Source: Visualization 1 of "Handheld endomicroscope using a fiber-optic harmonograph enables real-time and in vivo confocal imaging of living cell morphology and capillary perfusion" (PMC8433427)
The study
The authors build a thin contact probe that scans a single optical fibre in a Lissajous pattern, and test it on cells, excised mouse organs and living mice.

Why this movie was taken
It is an in vivo test. The bladder of an anaesthetised mouse was exposed through a small incision and the laparoscopic-type probe was held against its outer wall, aimed at blood vessels in the submucosa. Indocyanine green (ICG), which binds plasma proteins, was injected intravenously; imaging was 3 min after injection. Single grey channel: brighter means more ICG fluorescence (785 nm excitation). Each image is 256 × 256 pixels, rebuilt from the Lissajous scan at 10 full scans per second, with the display refreshed more often. Field stated for the system about 350 × 350 µm; no scale bar or clock in the frames.

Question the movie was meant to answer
What can the probe show of the vessels and their contents in a living animal, and how steady is the view over time?

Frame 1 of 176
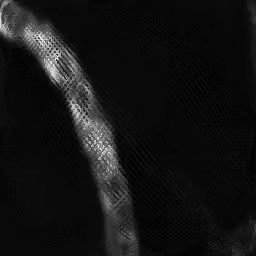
The bladder wall is fed by small arteries, drained by venules and linked by capillaries, which supply the muscle and urothelium as the organ fills and empties. ICG binds albumin and lipoproteins, so in an intact vessel it labels plasma and stays within the endothelium until it is cleared, mainly by the liver, over roughly 15-20 min in mice (PMC12456867). Red cells exclude the dye and should appear as dark gaps. The movie can therefore probe three things: whether the wall holds plasma in, how the blood moves, and whether breathing or bladder muscle shifts the vessel under the probe.

Three minutes after injection, one vessel about 40 µm wide, by the stated field, carries labelled plasma through otherwise dark tissue, so there is no obvious leakage. That calibre fits a venule or arteriole; a single image gives neither flow direction nor type. A rounded, bright-rimmed structure at one end may be a crossing or joining vessel. A very faint, thin line runs obliquely from beside this vessel toward a dim one at the opposite margin, probably a small or deeper vessel. The lumen is uneven, with bright stretches beside darker ones; red-cell-rich blood, local depth or uneven focus could each cause this. The woven texture comes from the scan lines and scales with brightness in dim vessels too, so it is neither cells nor evidence of flow.

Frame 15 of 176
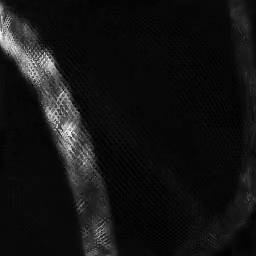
The bladder wall moves under the probe, carrying its vessels with it. It is nearly still for five images, jumps about 30 µm, mostly along the main vessel, in a single image, then slides steadily sideways by some 50 µm, ending about 35-40 µm from the start. The jump shows no smearing, so it is a very brief jerk or a short gap in the recording. A second, dimmer vessel, glimpsed only at the margins before, comes into view as a curve on the opposite side. Because both shift the same way and the main vessel stays about 42 µm wide, this is tissue displacement and not constriction or dilation. Breathing, detrusor contraction or hand movement could each cause the slide; whether it repeats with a regular rhythm would help separate them.

The second vessel's dimness probably means it lies deeper or partly out of focus, though less plasma in the light path would look similar. The faint oblique line now clearly reaches this vessel's lower bend, so it may be a fine branch running between the two.

Inside the main vessel, the fine mottling changes from image to image, but the broad bright and dark stretches largely keep their places on the wall. In a mouse muscle venule about 30 µm wide, blood moves about 1.5 mm/s (PMC4059650), roughly 150 µm per scan, so the broad stretches are unlikely to be passing blood. Flow direction and speed remain unknown.

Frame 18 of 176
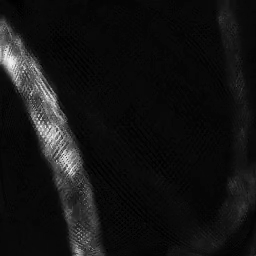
The bladder wall keeps sliding sideways under the probe, carrying both vessels a further 15 µm or so in small steps, and also eases back about 8-10 µm along the main vessel's length, opposite to its recent lengthwise drift. Their shared shift, with the main vessel still about 45 µm across, again fits tissue displacement and not a change in vascular tone. The sideways slide has had no return stroke, but the small lengthwise reversal keeps breathing, detrusor contraction and probe drift all possible.

The slide brings more of the second vessel into view. At its bend it now looks wider and reaches toward the outer margin, perhaps where a branch joins or another vessel crosses; the image cannot tell which.

In the main vessel, fine mottling in the brighter half changes from one image to the next, but the bright region as a whole stays put on the wall, and a dimmer stretch farther along persists beside it. Neither is likely to be a passing group of cells; a deeper or out-of-focus segment or a steadily cell-rich stream are guesses. The streaks along one side follow the scan lines, so they do not trace flow direction. The tissue outside stays dark, with no visible leakage.

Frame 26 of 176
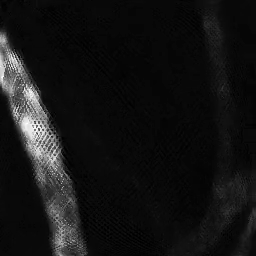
The bladder wall continues to slide sideways, carrying both vessels another 20 µm or so, slowly at first and at nearly 10 µm per image toward the end. Along the main vessel's length it also rocks: about 10-13 µm one way, then further back the other way as the slide quickens. This is a small return stroke, so breathing becomes at least as plausible as drift or a slow detrusor contraction, though one swing gives no rhythm. The vessels keep their spacing and the main one stays about 43-45 µm wide, so this still looks like the wall moving as a sheet rather than a change in vascular tone.

The slide brings in a third, thin vessel beyond the bend of the second, separated from it by dark tissue. The second vessel has dimmed slightly, probably because it moved further out of focus, and the link at its bend remains unresolved.

The main vessel's fine pattern keeps changing. Its brighter half fades unevenly, then a smooth, intense patch about 20 µm across appears in the latest image, possibly plasma with few red cells; seen once, it gives no direction or speed. The dimmer stretch persists in the same place on the wall.

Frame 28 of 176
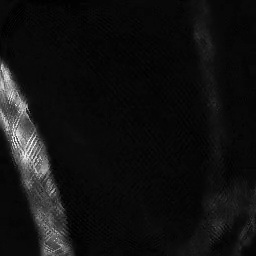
The bladder wall keeps the quicker pace it reached just before, moving roughly 22 µm in two images, about 10 and then 12 µm, against about 20 µm over the previous eight. Small marks along the second vessel and the corner at its bend shift together, and the main vessel stays about 43 µm wide, so the wall still moves as a sheet without a visible change in tone. This quickening counts against slow, steady drift; a breath, a detrusor twitch or a hand slip remains possible. More than half of the motion now runs along the main vessel, continuing its latest lengthwise swing, so lengthwise shifts of bright patches cannot by themselves be read as flow.

In the main vessel, the smooth bright patch fades within one image and is no longer distinct in the next. A passing plasma-rich region would do this, but so could uneven sampling of a moving wall. The persistently dimmer stretch still travels with the wall.

The third vessel now approaches the second's outer arm across a narrowing dark wedge, perhaps a fork, though a crossing would look similar.

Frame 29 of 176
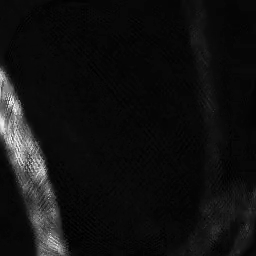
The bladder wall keeps sliding the same way but slows, carrying all the vessels only about 6-7 µm in this image. The main vessel keeps its calibre and its spacing from the second. The quick slide is therefore easing, as near the end of a breath, a detrusor twitch or a hand slip; one slower step cannot separate these.

Inside the main vessel, a dark, roughly diamond-shaped patch against one wall is gone, replaced by finer mottling, while a bright patch appears beyond the dimmer stretch, which persists. The coarse crossed bands of the previous image, and a step in the vessel's edge there, probably owed something to the wall moving between scan passes, so not all of that pattern was blood, and its loss does not prove that blood was replaced. Direction and speed remain unreadable.

The third vessel now seems to meet the second's outer arm at the top of the dark wedge, making a fork somewhat more likely, though a crossing is still possible.

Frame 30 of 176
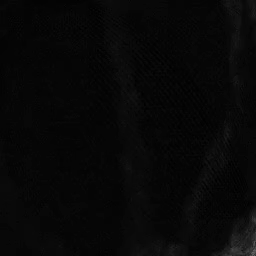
The probe is suddenly looking about 125 µm away in the same vascular bed, so the main vessel's disappearance means it left view, not that it closed or lost its dye. The second vessel's upper arm, just under 30 µm wide, lines up with a faint vessel here if the view moved roughly 105 µm sideways and 65-70 µm lengthwise in one image, about twenty times the previous step and without the smearing expected from so fast a slide. A cut in the recording is therefore likely, though a sudden hand or tissue jump remains possible. The easing slide cannot be followed across this break, and its cause stays unresolved.

Plasma still carries ICG, since a brighter structure enters at one corner. The second vessel looks dimmer than before, probably deeper or out of focus, or the probe has poorer contact. A thinner vessel beyond it, bent partway along, is probably the third vessel, and dim signal at the margin where the two approach fits the bend seen earlier. Their signal is too weak to read flow.

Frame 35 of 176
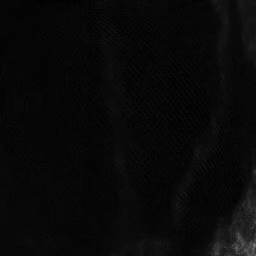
The bladder wall is sliding again under the probe, carrying the faint vessels 15-20 µm sideways in small, fairly even steps and bringing in more of the much brighter structure at the corner. Steps of about 4 µm per image are far too small to have carried the main vessel out of view, which strengthens the case for a break in the recording. Without a return stroke, drift, breathing and slow detrusor contraction remain possible.

The third, thin vessel stays one continuous tube with a bend. It briefly appears more kinked and slightly swollen at the bend, then straighter. Wall motion between scan passes could do this, as could slight local stretching or a short side branch; there is no clear change in tone.

The second vessel stays faint while the corner structure is bright, so plasma has not lost its dye; depth or poor focus is the likelier explanation. The corner structure's mottling varies, which flow or scan sampling could each produce, and gives no flow direction.

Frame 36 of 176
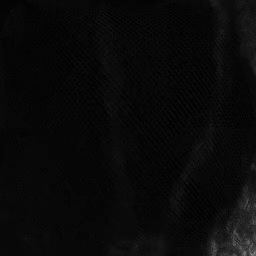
The bladder wall keeps sliding at its recent pace: it carries the vessels about 4-6 µm in this image, no less than between neighbouring images before. One such step could be part of a slow slide or jitter, and it does not separate drift from breathing or slow detrusor contraction.

The thin vessel is one smooth, gently bent tube, and the wider, step-like stretch below its bend in the previous image has evened out while its two ends stayed nearly in place. Real constriction or dilation of a vessel wall normally takes seconds, so this step was probably wall motion between scan passes rather than a change in calibre or tone.

The bright corner structure, probably a larger or shallower vessel, still holds ICG-labelled plasma behind a fairly sharp edge. Its mottling is rearranged, as flowing blood would do, though scan sampling alone could also rearrange it. The faint vessels remain too dim to read flow, and no leakage is evident.

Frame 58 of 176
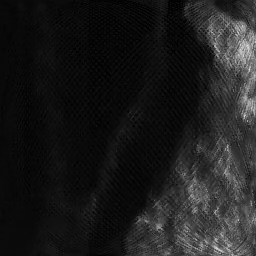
The bladder wall slides on under the probe, carrying its vessels roughly 85 µm: fast sideways at first, then almost pausing, then about 30 µm more, now mainly along the vessels' length. On the way it rocks back lengthwise twice, by about 5-10 µm. If each image lasts about one full scan, this spans over two seconds, when an anaesthetised mouse should breathe at least once. The large sideways part, with no return stroke, fits hand movement or slow detrusor contraction better than breathing; the small lengthwise rocking could be breaths.

The slide reveals that the bright corner structure and the one above it meet at a notch. The upper arm, about 50 µm wide, is flanked by dark tissue; the lower part exceeds 150 µm, suggesting a large venule or overlapping vessels. The bright arm's edge seemed to continue past the notch beside dimmer lumen, so it may cross over the broad part, or join it as an unmixed laminar stream. Both carry plasma behind a fairly sharp edge without obvious leakage, and their brightening probably reflects better position or focus, not dye accumulation.

The second and third vessels now curve toward each other in a faint U at their lower ends, as if connected. A small swelling at the third vessel's bend travels with the wall for a dozen images before it smooths out, so it is probably a real kink or short branch.

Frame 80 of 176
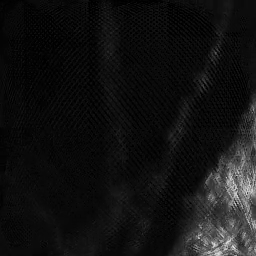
The bladder wall now slides back sideways: it carries the vessels roughly 85 µm across, the first large return stroke. That argues against steady one-way drift. Lengthwise it does not retrace its path but moves about 45 µm farther the way it was last going. The return comes in two hops of about 45-50 µm, each followed by a near-pause, with their fastest points some nine images apart. Such a slow, large excursion suggests hand sway or a detrusor contraction relaxing, with breathing perhaps adding the hops; two hops are too few to establish a rhythm.

The slide takes the upper bright arm and its notch out of view, so crossing versus joining stays unresolved. The broad vessel still holds plasma behind a distinct edge; its mottling keeps changing but gives no direction.

The thin third vessel, about 12-15 µm wide, brightens, probably from better focus or position. Its bright beads keep nearly the same places along it in the latest images, so they probably reflect bends or scan sampling rather than passing red-cell gaps. A dim bridge spans from it to the second vessel near their closest approach, while both continue beyond it, so a side connection is possible, though a crossing would look similar.

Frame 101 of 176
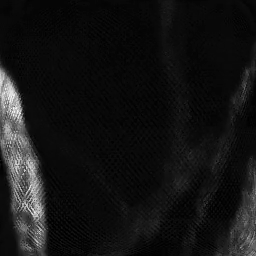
The bladder wall keeps moving in the return direction, carrying its vessels another 80-85 µm sideways: at first it shifts only lengthwise, by about 15-20 µm, then comes two more sideways hops, then it almost stops. The total return of about 170 µm far exceeds the outward slide of about 100 µm recorded since the break, so a detrusor contraction simply relaxing to its starting position fits less well than hand sway or repositioning. Counting the earlier two, four hops have come about 9-11 images apart, roughly one a second if each image is one scan. That would suit breathing superimposed on the sway, but four irregular hops are not proof.

The slide brings in a bright vessel about 44 µm wide, which is the original main vessel by its calibre and by its place opposite the second and third vessels. It therefore stayed open and labelled while out of view.

Its fine mottling changes while the wall is nearly still, but its broad pattern holds, so flow direction stays unreadable. A faint, thin vessel, roughly 10-15 µm wide, runs from beside the main vessel to the second vessel's lower bend, and a dim bridge links the second and third. Together they outline a possible chain of connections between the larger vessels, although crossings at different depths are not excluded. No leakage is evident.

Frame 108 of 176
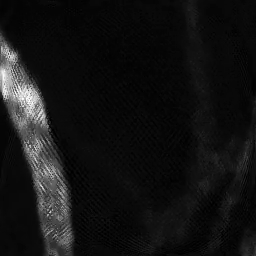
The bladder wall resumes its slide in the return direction after the near-stop, carrying its vessels another 30-35 µm in fairly even steps of roughly 4-6 µm per image. The broad vessel is almost carried out of view, while the main vessel keeps its calibre at roughly 45 µm, so there is again no sign of a change in vascular tone. This smooth run, without the earlier hops, adds no support for a breathing rhythm and fits hand sway or repositioning.

Within the main vessel, the boundary between a brighter segment and a dimmer stretch travels with the wall in this run. It does not lie where the dim stretch lay before the break: with the second vessel as landmark, it sits some 30 µm farther toward the bright end. The dim stretch is therefore not a permanent feature of one segment; a slowly changing focus or contact, or a shift in steady streams, is more likely than a fixed depth. The finer mottling changes each time, through flow or scan sampling, so direction and speed remain unreadable.

The dim bridge between the second and third vessels and the thin link to the second vessel's bend also move with them, so connections remain plausible, though crossings are not excluded. No leakage is evident.

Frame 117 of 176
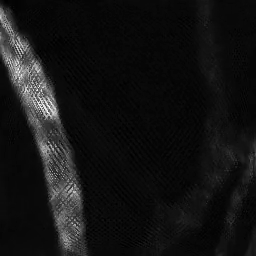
The bladder wall keeps sliding in the return direction but slows, carrying its vessels roughly 20 µm over nine images, against about 30-35 µm over the previous seven. The first step, about 4-5 µm, is among the largest; later sideways steps are smaller, and toward the end the motion turns mostly lengthwise before a last small advance. No sideways stroke reverses the motion, which still fits hand sway or repositioning better than a repeating breath, although tissue relaxation may contribute.

In the main vessel, the end of the bright segment keeps roughly the same place on the wall, though it blurs for one or two images and then sharpens against a dark patch about 20 µm across. Something steady over these images, such as local depth, focus or a stable stream, therefore probably sets the brightness step, while scan sampling and perhaps passing blood reshape it. The dark patch could be red-cell-rich blood, but it cannot be followed from image to image, so flow direction remains unreadable.

The main vessel's calibre is steady, and no leakage is evident. The third vessel is approaching the margin, leaving its link with the second unresolved.

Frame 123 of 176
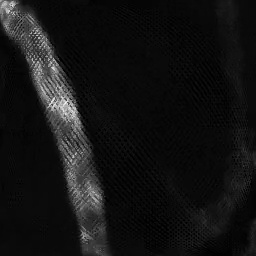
The bladder wall picks up again in the return direction, carrying its vessels about 30 µm, mostly across the main vessel's axis. Steps of a few micrometres come first, then a near-pause, and the last step is the largest at roughly 10 µm. This stop-and-go motion still has no reversal, so hand sway or repositioning remains likelier than a breathing cycle; the main vessel's calibre is steady, with no sign of altered tone.

The slide brings a bright, rounded end of the main vessel into view. It resembles the bright-rimmed structure at the start, further supporting the match to the original vessel; a bend, junction or crossing could each produce it.

Within the main vessel, the end of the bright segment travels sideways with the wall, and darker lumen recurs just beyond it. The dark patch I suggested might be red-cell-rich blood is therefore less likely to be one passing group. Finer mottling still changes, including a bright spot present for only one image, as flow plus scan sampling would produce. Direction remains unreadable and leakage is not evident.

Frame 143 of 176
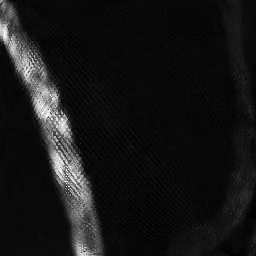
The bladder wall reverses under the probe: it first carries the main vessel about 15-20 µm farther sideways, nearly pauses, then brings it back by about 20 µm in the later images. In the middle of the pause it jumps about 20-25 µm along the main vessel in a single image, a brief jerk or a short gap in the recording, and it moves some 20 µm more that way during the return. This second turnaround argues against one-way drift. One slow swing gives no rhythm, so hand sway still fits better than breathing alone, though a detrusor contraction is possible. The wall has clearly not retraced its path. The main vessel stays roughly 40 µm wide, without a clear change in tone.

In the last few images the main vessel brightens by about a third while the tissue beside it stays as dark as before, and its broad pattern changes, with bright patches extending well into the formerly dim stretch. Better contact or focus probably explains much of this, since the whole visible lumen gains; a change in blood content could contribute. Between such changes the patches keep their places on the wall, and wall motion along the vessel prevents a reliable flow direction. There is no evident leakage.

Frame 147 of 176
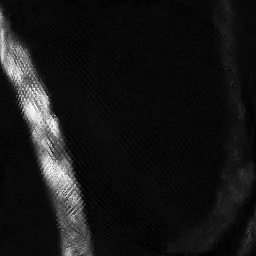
The bladder wall keeps sliding in its newly reversed direction, carrying both vessels about 12-16 µm in fairly even steps of 3-5 µm per image. This is now a sustained backward stroke without a hop, still fitting hand sway or slow tissue movement better than a breath. The third vessel re-enters beyond the dark wedge, and the main vessel keeps its calibre.

Inside the main vessel, several coarse bright patches, and a dark gap against one wall, recur in the same order and travel with the wall, while the fine texture is rewritten each time. The brightening of the last images has made these patches easier to follow than before. Blood in fast flow should not hold such patches in place, so they probably reflect steady streams, local depth or very slow flow, perhaps slowed by probe pressure. In the last image, brightness spreads about 30 µm farther into the dim stretch, possibly plasma-rich blood moving that way, but one image cannot establish direction.

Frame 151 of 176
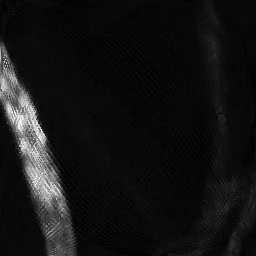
The bladder wall's reversed slide picks up speed, carrying all three vessels roughly 25-30 µm in four images, with the last step the largest at about 12 µm. Much of that last step runs along the main vessel. A long stroke that is still gathering pace again fits hand sway or a slow tissue shift better than steady drift; no breathing rhythm appears, and the vessel keeps its roughly 40 µm calibre.

Inside it, the bright patch against one wall travels almost exactly with the tissue, supporting a steady stream, local depth or slow flow over fast-moving blood. The neighbouring dark gap is less stable: it grows indistinct and is largely filled by fine mottling. The brightness that had spread into the dim stretch falls back in the very next image, so my suggestion of plasma-rich blood moving that way loses support.

The second vessel stays faint, while more of the third enters; they converge near the margin, still without a clear junction. No leakage is evident.

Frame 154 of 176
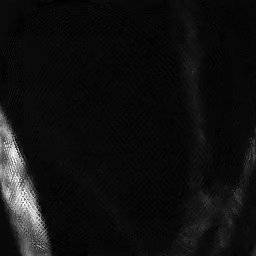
The bladder wall holds its faster pace in the reversed slide, carrying every vessel roughly 40 µm in three images (about 13-16 µm each), at first more along the main vessel and then more across it. The main vessel stays about 40 µm wide, so this is still the wall moving rather than a change in tone. A stroke this long again suits hand sway or a tissue shift, but does not separate them.

Coarse bright patches in the main vessel keep travelling with the wall. One becomes smooth and intense for an image but stays in place on the tissue, so it gives no evidence of fast flow.

The slide brings the second and third vessels fully alongside each other. A dim bridge again spans them above the dark wedge, supporting a connection, though a crossing at another depth could look similar. The faint thin link between the main vessel and the second vessel's bend also shifts with the tissue, so it is a real small vessel, probably deeper or out of focus. No leakage is evident.

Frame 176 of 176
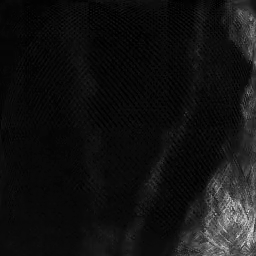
The bladder wall continues its reversed slide, carrying the vascular bed roughly 125 µm sideways: about 10-16 µm per image at first, then slowing. When the sideways motion nearly stops, the wall does not pause but turns and runs some 40 µm along the vessels' length, before a last abrupt sideways step of about 15 µm. This second long swing has no clear breath-like rhythm, so hand sway or repositioning remains likelier, with detrusor contraction not excluded.

The main vessel leaves view step by step, still brightly labelled, while the broad vessel re-enters opposite it. The upper arm and notch then return, joined to the broad part by a dimmer strip, so junction versus crossing stays open. The bridge between the second and third vessels moves with them, supporting a connection. The small swelling at the third vessel's bend is also back, at the same place on the vessel as during the first outward slide, and travels with the wall before flattening. Its return makes a real kink or short branch likelier than a scan artefact.

Edges stay distinct without obvious leakage. The movie thus shows labelled plasma largely retained in a branching bed, but flow direction and speed remain unreadable.

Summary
The mouse bladder wall is supplied by vessels whose endothelium holds ICG-bound plasma protein inside the lumen, while red cells exclude the dye. Three minutes after injection, labelled plasma fills a main vessel about 40-45 µm wide, fainter bent and thin vessels, and a broad structure over 150 µm wide. The tissue between them stays dark throughout. There is no clock; at one full scan per image the movie would last about 18 s, or less if refreshed faster.

The wall slid under the probe in frames 1-29, with a 30 µm jump at frame 6 and its quickest steady motion around frames 25-28. At frame 30 the view jumped about 125 µm within the same bed, probably through a cut. The wall then moved outward about 100 µm to frame 58 and returned about 170 µm sideways by about frame 135. It jumped 20-25 µm lengthwise at frame 134, then swung back about 200 µm by frame 176. The main vessel re-entered from frame 87 at its former calibre, so it had left view rather than closed. The long, irregular swings fit hand sway or repositioning best; detrusor contraction is not excluded. A smaller rocking, with a cycle of roughly 8-10 images, could be breathing, but it does not stand out clearly from irregular motion.

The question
The movie answers this partly. It clearly shows that the probe resolves plasma-filled vessels in a living animal, from about 12-15 µm wide (frame 80) to over 150 µm (frames 58 and 176), with distinct edges and no obvious leakage. Leakage that is slow or faint could be missed. Vessel contents are poorly resolved: no red cell or plasma gap can be followed in the main vessel, and direction and speed are unreadable. The fine mottling is as strong, relative to brightness, in dim vessels as in bright ones, so much of it is scan sampling. In a mouse muscle venule about 30 µm wide, blood moves about 1.5 mm/s (PMC4059650), which would cross nearly half the field in one scan. The view is not steady: the wall drifts by about 100 µm or more (frames 36-58, 154-176), although the same vessels can be found again (frames 29 and 106, 18 and 145).

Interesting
Coarse bright patches in the main vessel stay with the wall instead of moving along the lumen, most clearly in frames 143-154 but also in frames 6-29 and 105-133. Yet after the break the dim stretch lies some 30 µm from its earlier place, and the lumen brightens by a third near frame 141. Focus, contact pressure or steady streams might set the pattern. I am unsure. Varying contact force while line-scanning labelled red cells would separate these.

A bright arm about 50 µm wide meets the broad vessel at a notch, with a dimmer strip beside it (frames 58 and 176). This could be venules joining with unmixed streams, or one vessel crossing another. Confidence is low, because there is no depth information. A depth series with tracked red cells would show whether the lumens join.

A thin link runs from beside the main vessel to the bend of the second (frames 1-29, 81-108, 149-158), and a dim bridge joins the second to the third (frames 60-117, 154-176). They may be anastomoses offering alternative routes when filling stretches the wall. Connections are moderately likely; their function is a guess. Depth imaging and following a dye bolus, at different bladder volumes, would test both.

